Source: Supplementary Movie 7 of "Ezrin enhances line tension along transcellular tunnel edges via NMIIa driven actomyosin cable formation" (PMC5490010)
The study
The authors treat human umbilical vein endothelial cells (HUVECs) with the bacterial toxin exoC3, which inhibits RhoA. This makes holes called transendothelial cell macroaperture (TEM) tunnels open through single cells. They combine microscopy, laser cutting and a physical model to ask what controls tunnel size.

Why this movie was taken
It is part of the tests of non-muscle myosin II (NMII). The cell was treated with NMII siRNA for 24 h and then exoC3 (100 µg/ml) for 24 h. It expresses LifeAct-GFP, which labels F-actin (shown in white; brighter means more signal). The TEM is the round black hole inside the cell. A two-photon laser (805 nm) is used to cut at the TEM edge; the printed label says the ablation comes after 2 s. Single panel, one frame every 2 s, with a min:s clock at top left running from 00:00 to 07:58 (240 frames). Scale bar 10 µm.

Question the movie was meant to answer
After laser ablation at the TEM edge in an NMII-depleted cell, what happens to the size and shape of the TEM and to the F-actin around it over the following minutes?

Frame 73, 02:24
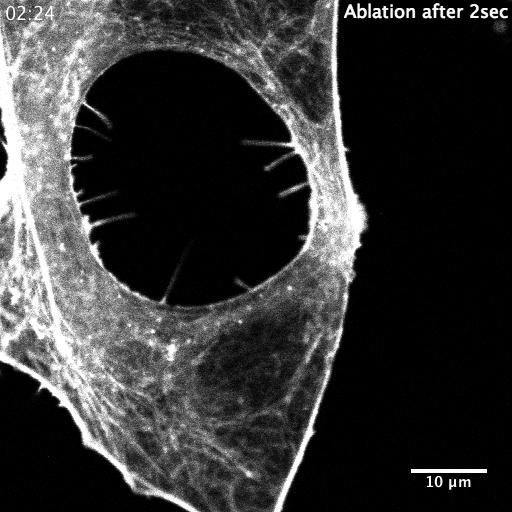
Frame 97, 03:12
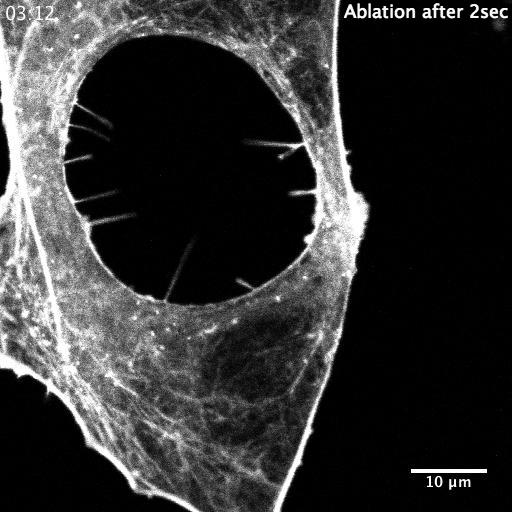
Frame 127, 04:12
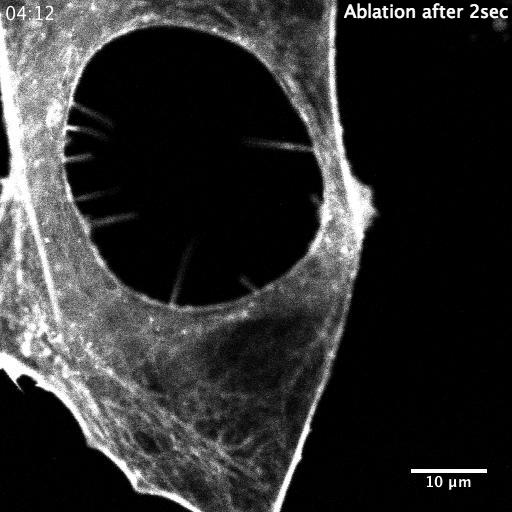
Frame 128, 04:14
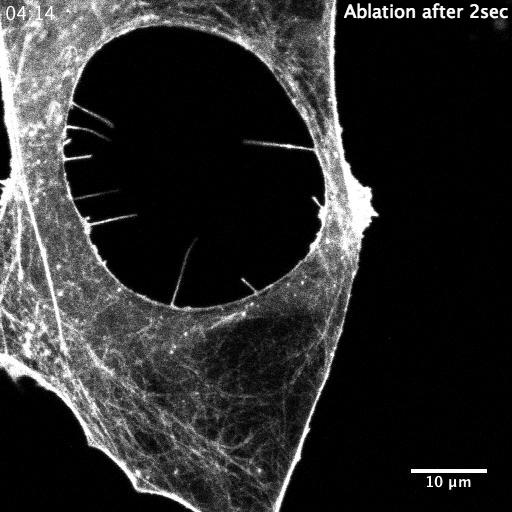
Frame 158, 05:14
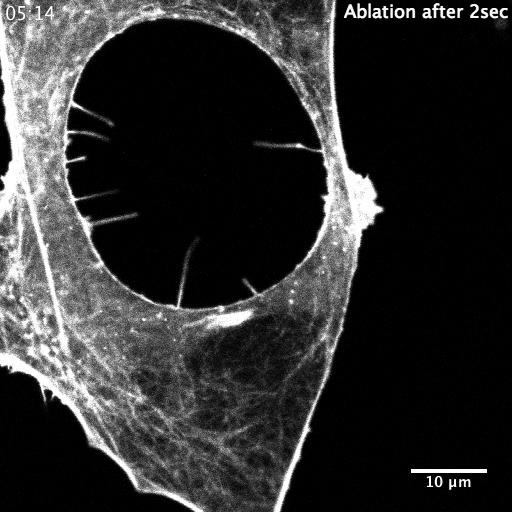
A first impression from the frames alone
Two neighbouring fibres may zip into one, and the later bead may be the tip of the absorbed fibre. Frames: the shorter second fibre slides its base toward the long fibre (frames 62-76). The two share a base as a V with a narrowing angle (frames 82-97). By frame 103 only one fibre remains, with a thick bright basal part. By frames 110-117 a bead lies roughly 3-3.5 µm from the rim, close to the length of the second fibre just before it disappeared. The notes treated loss of the short fibre and appearance of the bead as unrelated events. Inference: the short fibre was not simply reabsorbed but adhered laterally to the long one, and its knobbed tip became the bead. Known: lateral zippering occurs between axons and other thin protrusions when adhesion outweighs tension and bending. If it occurs here, the closing angle could report the ratio of adhesion to fibre tension.

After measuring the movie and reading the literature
Retraction fibres zip together behind a retreating cell edge
In two cells, three pairs of thin actin-filled threads left behind a retreating edge were seen to join side by side, and in one of them the knob at the tip of the shorter thread survived as a bead that slid along the longer one.

When the tunnel edge retreats after the laser cut, it leaves thin actin-containing fibres pointing into the hole. The first reader proposed that two of them zip into one and that a later bead is the tip of the absorbed fibre. Both hold up for this event; the proposed mechanism is untested.

The short fibre ends in a bright knob. Tracked in every frame, it reaches x=279 at frame 101, touches the long fibre at 102, and continues as a bead at x=282-284. The fibre was still about 3.4 µm long when it joined. Signal in the shared stretch, relative to the unjoined distal stretch, was 2.62±0.17 before and 2.74±0.36 after; the long fibre alone would give about 1.4. Against exact addition, the ratio dipped to 2.0-2.2 just after joining, the raw total fell 10%, focus was worsening, and by frame 128 the stretch beside the bead had weakened.

One detail of the first reading is wrong. The V does not narrow steadily: it is mostly 31-43° from frame 71 to 94 and collapses at 95-101. The bead then slides about 1.5 µm rimward while the long fibre's tip stays nearly still.

Joining repeats in the one other movie where it could be tested. In the ezrin-depleted cell of Movie 9, two pairs at the outer edge become Y-shaped as the fork runs outward. That makes three clear pairs in two cells, all base first. It is therefore not confined to the tunnel rim or to myosin depletion. Limits there: tips creep by about 0.7 µm, and the lower pair's signal drops unexplained at frame 70 with one arm later lost. No bead was seen in those two. In the main movie two neighbouring fibres on the far side stay separate for minutes, so joining is not inevitable. No untreated cell had suitable pairs.

What drives closure is unknown. Membrane adhesion and coalescence of two membrane sleeves predict the same pictures in one F-actin channel. The adhesion-to-tension readout does not suit the original pair, whose short fibre had a free, retracting tip.

The source paper does not mention the event, although the fibres appear unlabelled in Figs 4d and 5d. The nearest papers I opened describe zipper-like fusion of filopodial bundles (PMC7296148) and axon zippering (PMC5478281). What remains is base-first joining of retraction fibres, with one sliding tip bead: a real but modest new case of a known kind. The tether-coalescence literature was not reached.

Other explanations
(a) Short fibre fully resorbed, bead unrelated. Against: continuous track and signal staying above the long-fibre-alone level. 0.03.

(b) Overlap in projection without contact. Against: the bead stays aligned for more than 2 min and through buckling of the long fibre (frames 158-170); shared stems in Movie 9. For: no z-stack. 0.04.

(c) Membrane-sleeve coalescence driven by membrane tension and bending instead of adhesion (a rival for mechanism, not for joining). For: bases converge first, V becomes Y, bead can slide. No decisive evidence; I could not open a paper on it. About 0.45.

(d) Rim movement alone brings the bases together. Explains frames 62-88, but not forks moving away from the rim between tips that stay apart in Movie 9. About 0.1 as sufficient.

(e) Bead is a swelling made on the long fibre. Against: it is found exactly where the tip landed. 0.02.

(f) Focus or splice artefact. Refocus is 26 frames later. <0.01.

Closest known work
Nearest opened: PMC7296148 (passages). Filopodial actin bundles of one fibroblast drift laterally, collide and fuse 'in a zipper-like manner' within seconds, starting at tips. Same: lateral joining of actin protrusions of one cell in seconds. Differs: growing bundles in a lamellipodium, tip first; here fibres behind a retreating edge, base first.

PMC5478281 (opened, passages): axon shafts zipper through adhesion against tension, vertex about 1 µm/min, force balance S=2T(1-cos(beta/2)). Same: V/Y geometry and moving vertex. Differs: axons, slower, near equilibrium.

Not opened, abstracts only: PMC9786993 and PMC10397319 (migrasomes at ends and branch points of retraction fibres, a check, so branched retraction fibres are known); PMC3788765 (contacts between dendritic filopodia). Tether coalescence is known to me from memory only; searches 24, 31 and 37 did not return it.

Left as new: base-first joining of retraction fibres (3 pairs, 2 cells) and, in 1 event, an absorbed tip that slides on its neighbour.

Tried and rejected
The automated fork detector picked up the rim in most frames from 82 to 101; only frames 93 and 100 plus the images were used. First angle fits mixed in rim pixels and were replaced. The bead detector locked onto another spot at 102-104 and failed at 118; rim position at y=140 jumps by up to 10 px, so the bead-to-rim distance is approximate. In Movie 9 a moving haze contaminates the lower pair after frame 78, and the upper pair's intensity was not measured. Left-hand fibres of the main movie are a negative case: two upper-left neighbours stay separate for more than 5 min. Merger of a short spike with the third fibre (frames 20-28) is suggestive but too close to the rim and is not counted.

